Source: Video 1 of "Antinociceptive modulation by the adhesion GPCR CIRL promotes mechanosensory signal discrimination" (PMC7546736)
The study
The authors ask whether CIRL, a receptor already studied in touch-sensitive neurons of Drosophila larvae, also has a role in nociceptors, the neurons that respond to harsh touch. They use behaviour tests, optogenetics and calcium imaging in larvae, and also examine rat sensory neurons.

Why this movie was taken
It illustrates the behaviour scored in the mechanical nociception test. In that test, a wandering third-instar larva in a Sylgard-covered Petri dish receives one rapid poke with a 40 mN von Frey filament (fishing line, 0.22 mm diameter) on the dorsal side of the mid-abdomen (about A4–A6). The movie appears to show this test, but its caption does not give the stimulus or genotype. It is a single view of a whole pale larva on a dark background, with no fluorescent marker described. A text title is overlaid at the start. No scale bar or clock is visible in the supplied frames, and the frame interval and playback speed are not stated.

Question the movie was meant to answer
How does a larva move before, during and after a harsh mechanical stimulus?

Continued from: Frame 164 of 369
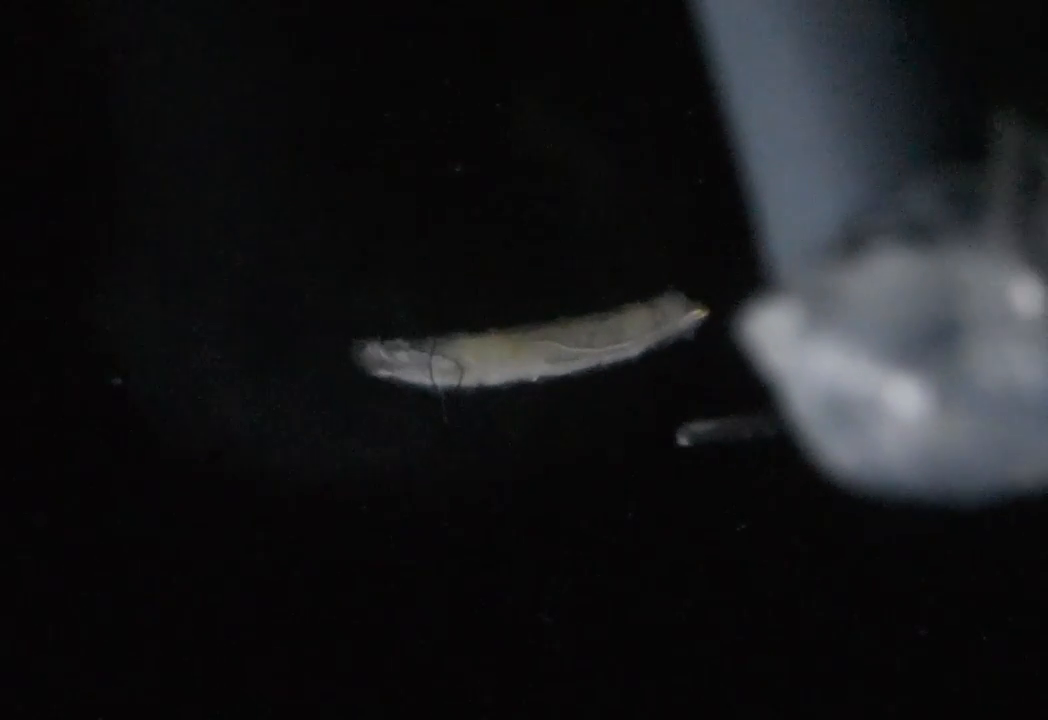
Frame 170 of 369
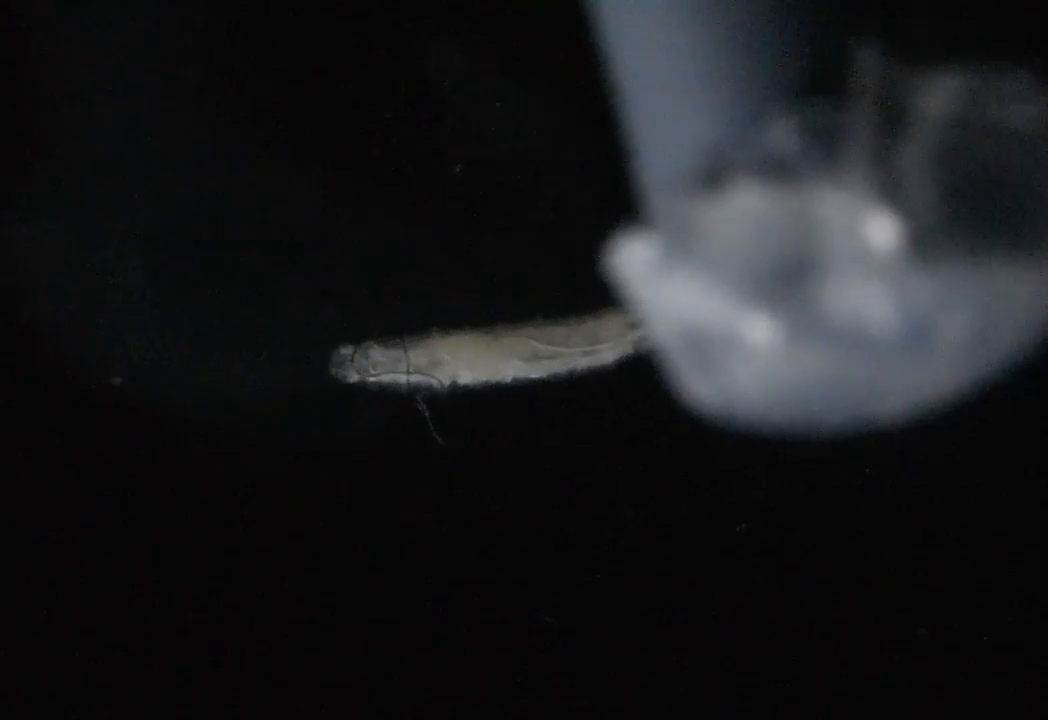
The larva continues its stride while the filament reaches its tail region, but no nociceptive escape is visible yet. It first holds a shallow C with the head tip turned aside and hardly advancing, as the spiracle-bearing tail moves headward. The body then straightens and the head pushes forward, most clearly in the last step. As in earlier strides, posterior shortening is probably followed by fluid-driven extension of the front. The opening of the C, like earlier ones, looks like steering rather than the bend that precedes a roll.

The filament tip comes to overlap the tail just as the body straightens, before the holder hides both, so contact and indentation cannot be confirmed. If it does touch, it lies well behind the usual A4–A6 target. In other work, posterior touch can hasten forward crawling, so the late head extension could be a mild touch response or simply the stride finishing. The tracheal trunk stays on the upper face, ruling out a visible roll.

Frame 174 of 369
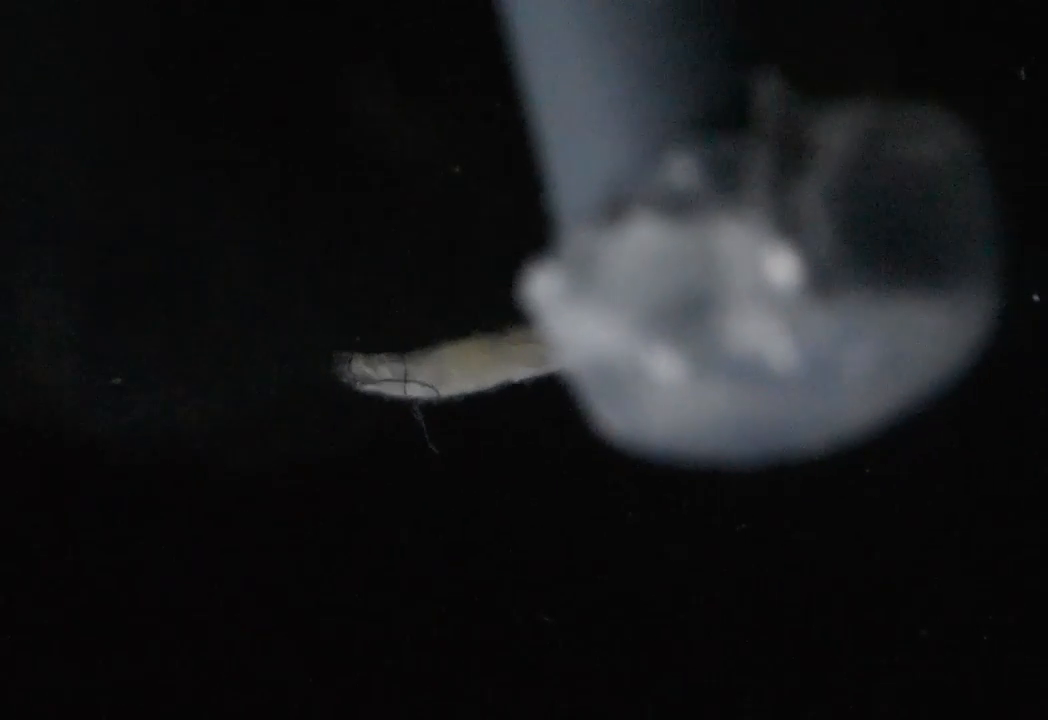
The larva breaks off its quiet posture with an abrupt bend, the first movement here that could plausibly be a response to the poke. At first the head and anterior body barely move while the holder advances headward and hides more of the abdomen. This stillness gives no support to my suggestion of touch-hastened crawling; the earlier head extension was probably the stride finishing.

In the last step, the visible body bows into a shallow C, its middle shifting toward one flank while the head tip turns the other way. The tracheal trunk, visible beside the holder until then, is no longer distinct there, which could mean rotation is beginning or simply that the holder covers it.

If the filament is indenting the mid-abdomen, class IV nociceptors would be loaded now, and muscles along one side may be contracting together. But the contact is hidden, so the filament could instead be pushing the soft body sideways. No roll is visible yet.

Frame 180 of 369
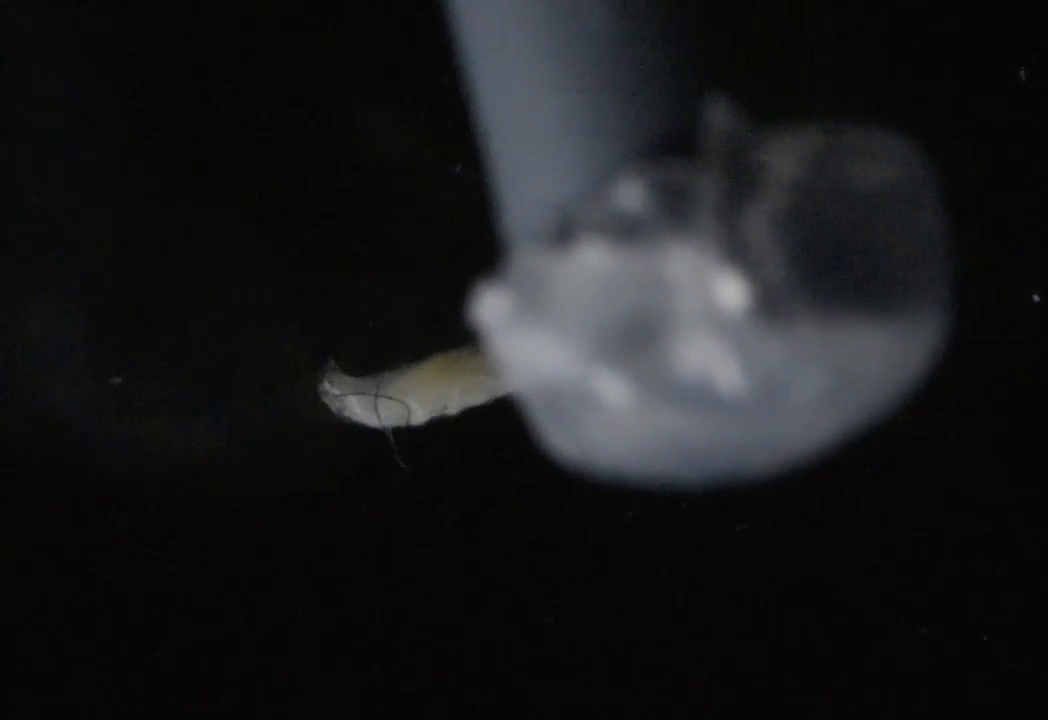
The larva deepens its bend, moving toward the C-shaped posture that often precedes an escape roll, though no roll is visible. Its head tip first curls slightly aside and the posture then nearly holds. In the last two steps the head hooks more sharply, while the body behind it bows toward the opposite flank and slides forward and sideways. The region carrying the strand travels farther than the head tip, so the front folds rather than extending as in a stride. Probably, longitudinal muscles on the concave side shorten together across several anterior segments.

If class IV nociceptors are loaded beneath the holder, this could be their circuit switching the larva from crawling to escape. However, the holder also pauses and then advances over roughly the same steps, so the filament may be passively pushing the soft body; the local head hook is harder to explain that way. Yellowish internal tissue shows more clearly on the upper face, perhaps from a slight rotation. A pale line beside the holder, probably the front of the tracheal trunk, still lies on the upper face mid-interval, so the body has not turned far. The rest of the abdomen is hidden, so the poke cannot be confirmed.

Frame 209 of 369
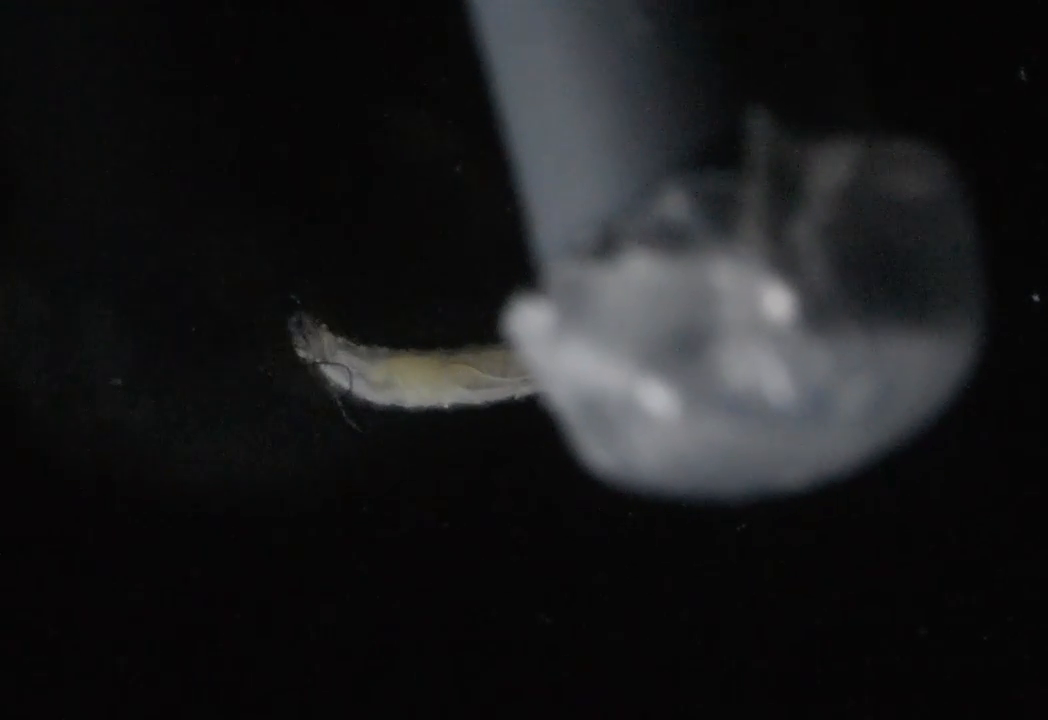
The larva has not escaped by rolling. It opens its anterior bend and resumes reaching and steering. The holder first pushes slightly farther headward while the head hook straightens, then it backs off. As it withdraws, the front extends and the strand shifts headward, leaving the anterior body almost straight. Elastic recoil of the fluid-filled cuticle, active extension, or both could explain this.

The tracheal trunk reappears on the upper face as the holder uncovers it and stays there, so there is no sustained rotation, although a brief tilt under the holder could have been missed. The earlier bend now looks less like an early escape response and more like passive pushing combined with a head turn.

With the holder almost still, the head then swings steadily toward one flank and the body creeps forward, forming a shallow open C. This bend is probably active, from unequal contraction of anterior muscles, and fits steering. It could still precede a roll, but neither filament contact nor nociceptor activation is demonstrated.

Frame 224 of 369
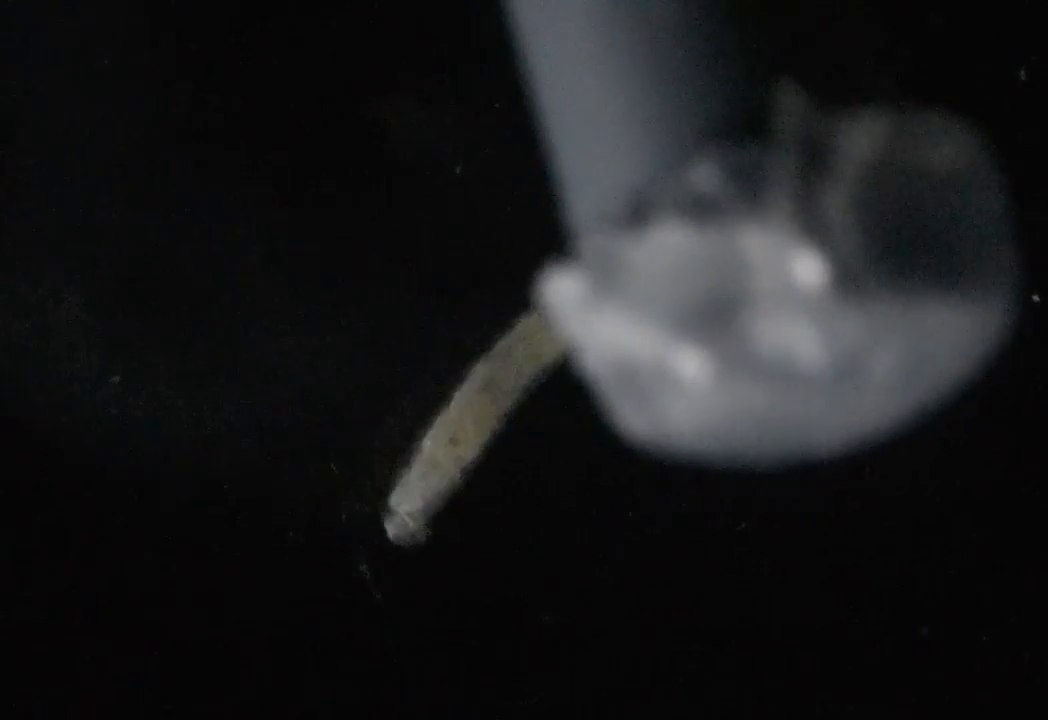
The larva rotates about its long axis, giving the strongest sign so far of an escape roll. After briefly holding its C-bend, it loses the tracheal trunk from its upper face while the looped strand moves from the flank onto that face. The body shifts sideways the same way as this surface, as rolling predicts, so the preceding C may have been more than steering.

The filament then comes into view beside the abdomen, folded into a sharp kink for about six frames, so it is buckling under load. A von Frey fibre that buckles is delivering close to its rated force, so class IV nociceptors beneath it are very probably being deformed. The contact itself stays hidden behind the holder, around mid-body. The rotation is visible about three frames before the kink, so hidden pressure could have triggered it or simply tipped the body.

The head next swings the other way, slowly while the filament stays kinked; as the kink disappears, the visible body sweeps rapidly to a new heading. The strand is left on the dish beside the head during this sweep, so its loss from the upper face is not evidence of rotation. The trunk remains out of view, so the back has not clearly come up again. Unequal body-wall contraction probably drives both turning and rotation, but a full roll is not yet shown, and the holder may contribute passive pushing.

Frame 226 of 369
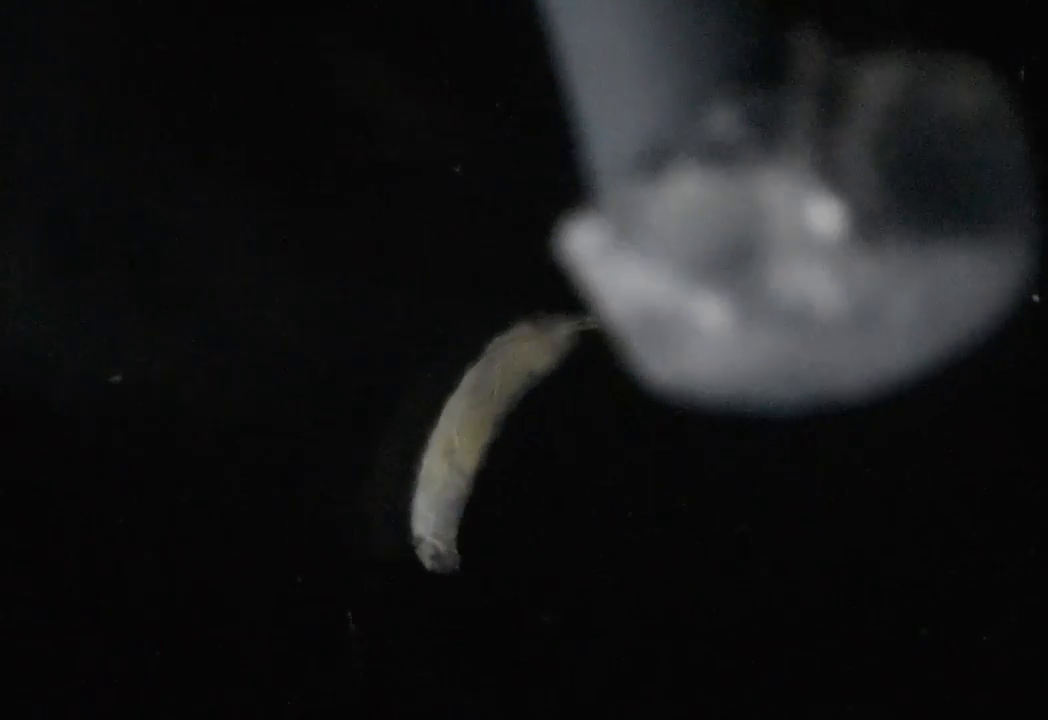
The larva curls into a C along most of its length, the posture that in other work typically accompanies escape rolling. In two quick steps its head swings toward one flank while the middle bows slightly toward the other, and the newly exposed, tapering tail also points toward the head's side. Probably, longitudinal muscles on the concave side shorten across many segments together, rather than in the sequence of a crawling wave.

The holder backs away as the curve deepens, which makes passive pushing a weaker explanation than before, although elastic recoil after unloading could contribute. Since the filament has just buckled beside the abdomen, this fits class IV nociceptor input, relayed through central interneurons, outlasting the stimulus; the contact itself remains unseen.

A fine pale line appears on the upper face at mid-body, next to the dark spot. It cannot be the strand, which now lies on the dish clear of the head, so it is probably a trachea brought up by rotation. A full roll is still not shown.

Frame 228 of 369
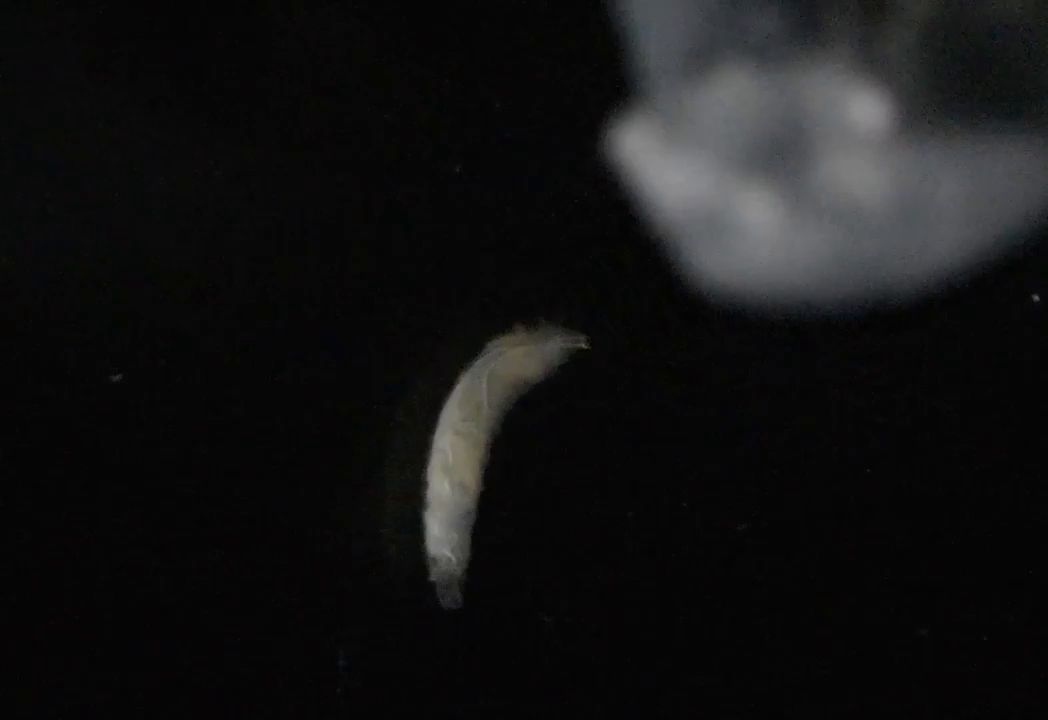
The larva holds its C-bend but pushes its head out, so it seems to be moving from bending toward forward reaching. Over both steps the translucent anterior tip extends and the front half straightens, leaving the curve mostly in the posterior half. The tail shifts less than the head, so the body probably lengthens as internal fluid pressure extends the anterior segments. The holder withdraws and exposes the whole tail with no filament resolved on it, so this movement is probably the larva's own, though elastic recoil could add to it.

The fine line noted at mid-body now looks like a trachea: paired pale lines converge on the spiracle-bearing tail, as the dorsal trunks should. The back is therefore turned at least partly upward again. After the trunk's earlier disappearance, the larva has either rotated onward through a roll or simply tilted back. The middle shifts slightly toward the concave side, as a roll in that direction would carry it, but the trunks' path was hidden, so a completed nocifensive roll remains unproven.

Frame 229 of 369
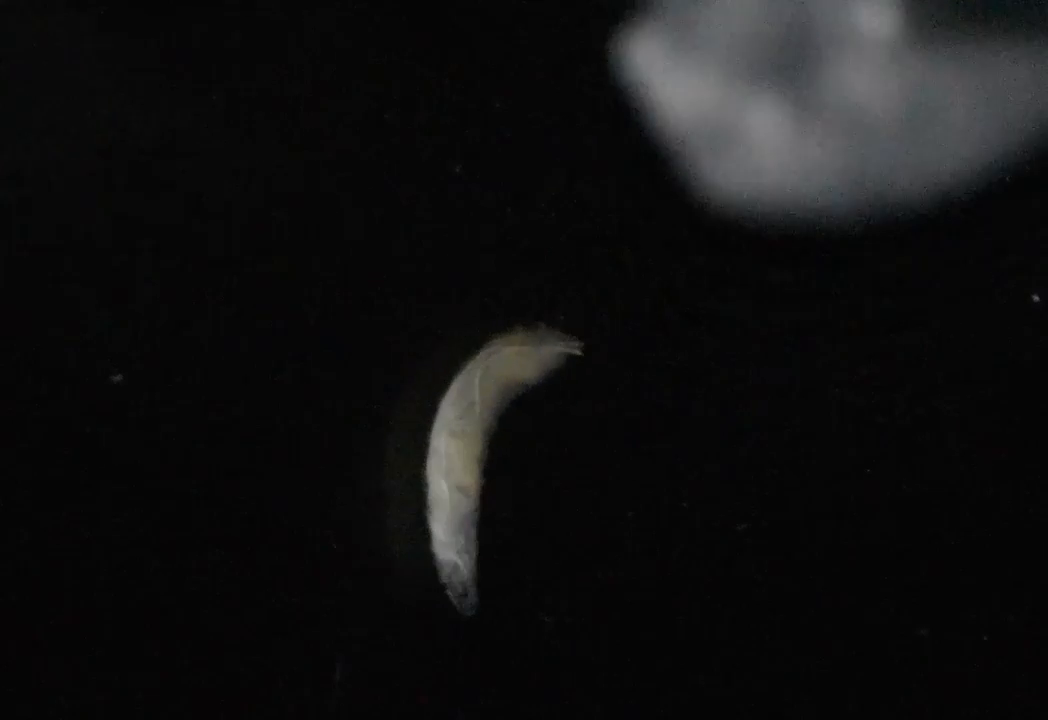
The larva tightens its C again, now at both ends, so my reading that it was passing from bending to forward reaching looks premature. The head tip swings toward the concave side and the spiracle-bearing tail curls toward the same side, while the convex flank at mid-body hardly moves. Probably, longitudinal muscles along the concave side are shortening together across many segments, which a crawling wave would not do. The holder is well clear and still receding, so the larva is almost certainly making this movement itself.

The trachea running forward from the tail shifts slightly toward the convex flank although the body outline there stays put, and dark marks, perhaps the mouthparts, become clearer at the head. Both could reflect a small rotation accompanying the bend. If a poke was delivered, nociceptive circuits could be sustaining this posture after it ended, but the rotation is slight and one frame step cannot establish a roll.

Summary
A *Drosophila* larva crawls by passing muscle contraction forward along its fluid-filled body wall and steers by contracting its sides unequally. From other work, harsh touch excites class IV nociceptors, whose central circuits can replace crawling with a C-bend and corkscrew roll. No clock is visible, so times are frame numbers.

In frames 1–123 the larva crawls, steers and makes brief partial rotations; its spiracle-bearing tail advances before its head in several strides. In frames 123–131 it twists and bends into a shallow C, then recovers as the filament appears (149) and sweeps past. The filament reaches the tail at 168–170. An anterior bend at 174–180 opens by 209, and passive pushing may have contributed to it. At 212–214 the trachea leaves the upper face as the body shifts sideways; at 215–220 the filament is sharply kinked beside the abdomen, and the larva then sweeps to a new heading. It keeps a C as the holder withdraws (226–230), and by 240 it has closed to about three-quarters of a circle. From about 231 to the last frame it rolls continuously: the tracheal trunks cross the upper face from the concave to the convex side again and again, about every 29 frames, giving at least four full turns. The body travels sideways, convex side leading, by about one body length.

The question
The movie answers it well for this larva. Before the stimulus it crawls and steers, with occasional tilts. During the poke it rotates partly and turns abruptly; the buckled filament shows that force was applied, but the holder hides the contact, and rotation is visible about three frames before the kink. After the stimulus it makes a sustained corkscrew roll in a C-bend, with the holder gone, so passive pushing cannot explain it. The movie ends while it is still rolling, so the return to crawling is not shown. One larva, without stated genotype or control, says nothing about CIRL.

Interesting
1. The roll outlasts the force by about 140 frames (230–369). While the body turns through it, the C keeps facing nearly the same way, so successive muscles must shorten as they reach the inner curve. In other work muscle activity travels around the circumference and peaks in that inner curve (PMC13615696), and a descending inhibitory neuron helps end rolling (PMC11357356). I am confident in the roll; that central circuits sustain it is an inference. Force-timed pokes with calcium imaging of class IV neurons and downstream interneurons would test it.

2. The larva twists and bends before the filament is visible (123–131), and makes partial rotations at 24–31 and 94–98. Parts of the rolling motor programme may be available for posture or steering without noxious input. I am fairly sure of the movements but unsure of their cause, since touch before the clip or outside the view is possible. Filming unstimulated larvae while silencing class IV neurons would test this.

3. The holder covers the larva from about 170 without a roll, and sustained rolling follows only after the filament buckles (215–220). Nociceptors may need the filament's full force before escape is released. I am unsure, because earlier contact is hidden and may have been absent. A graded series of filament forces with the contact in view would test this. The debris strand on the anterior body is left behind in the rapid sweep at 221–224, before sustained rolling, so rolling did not shed it.

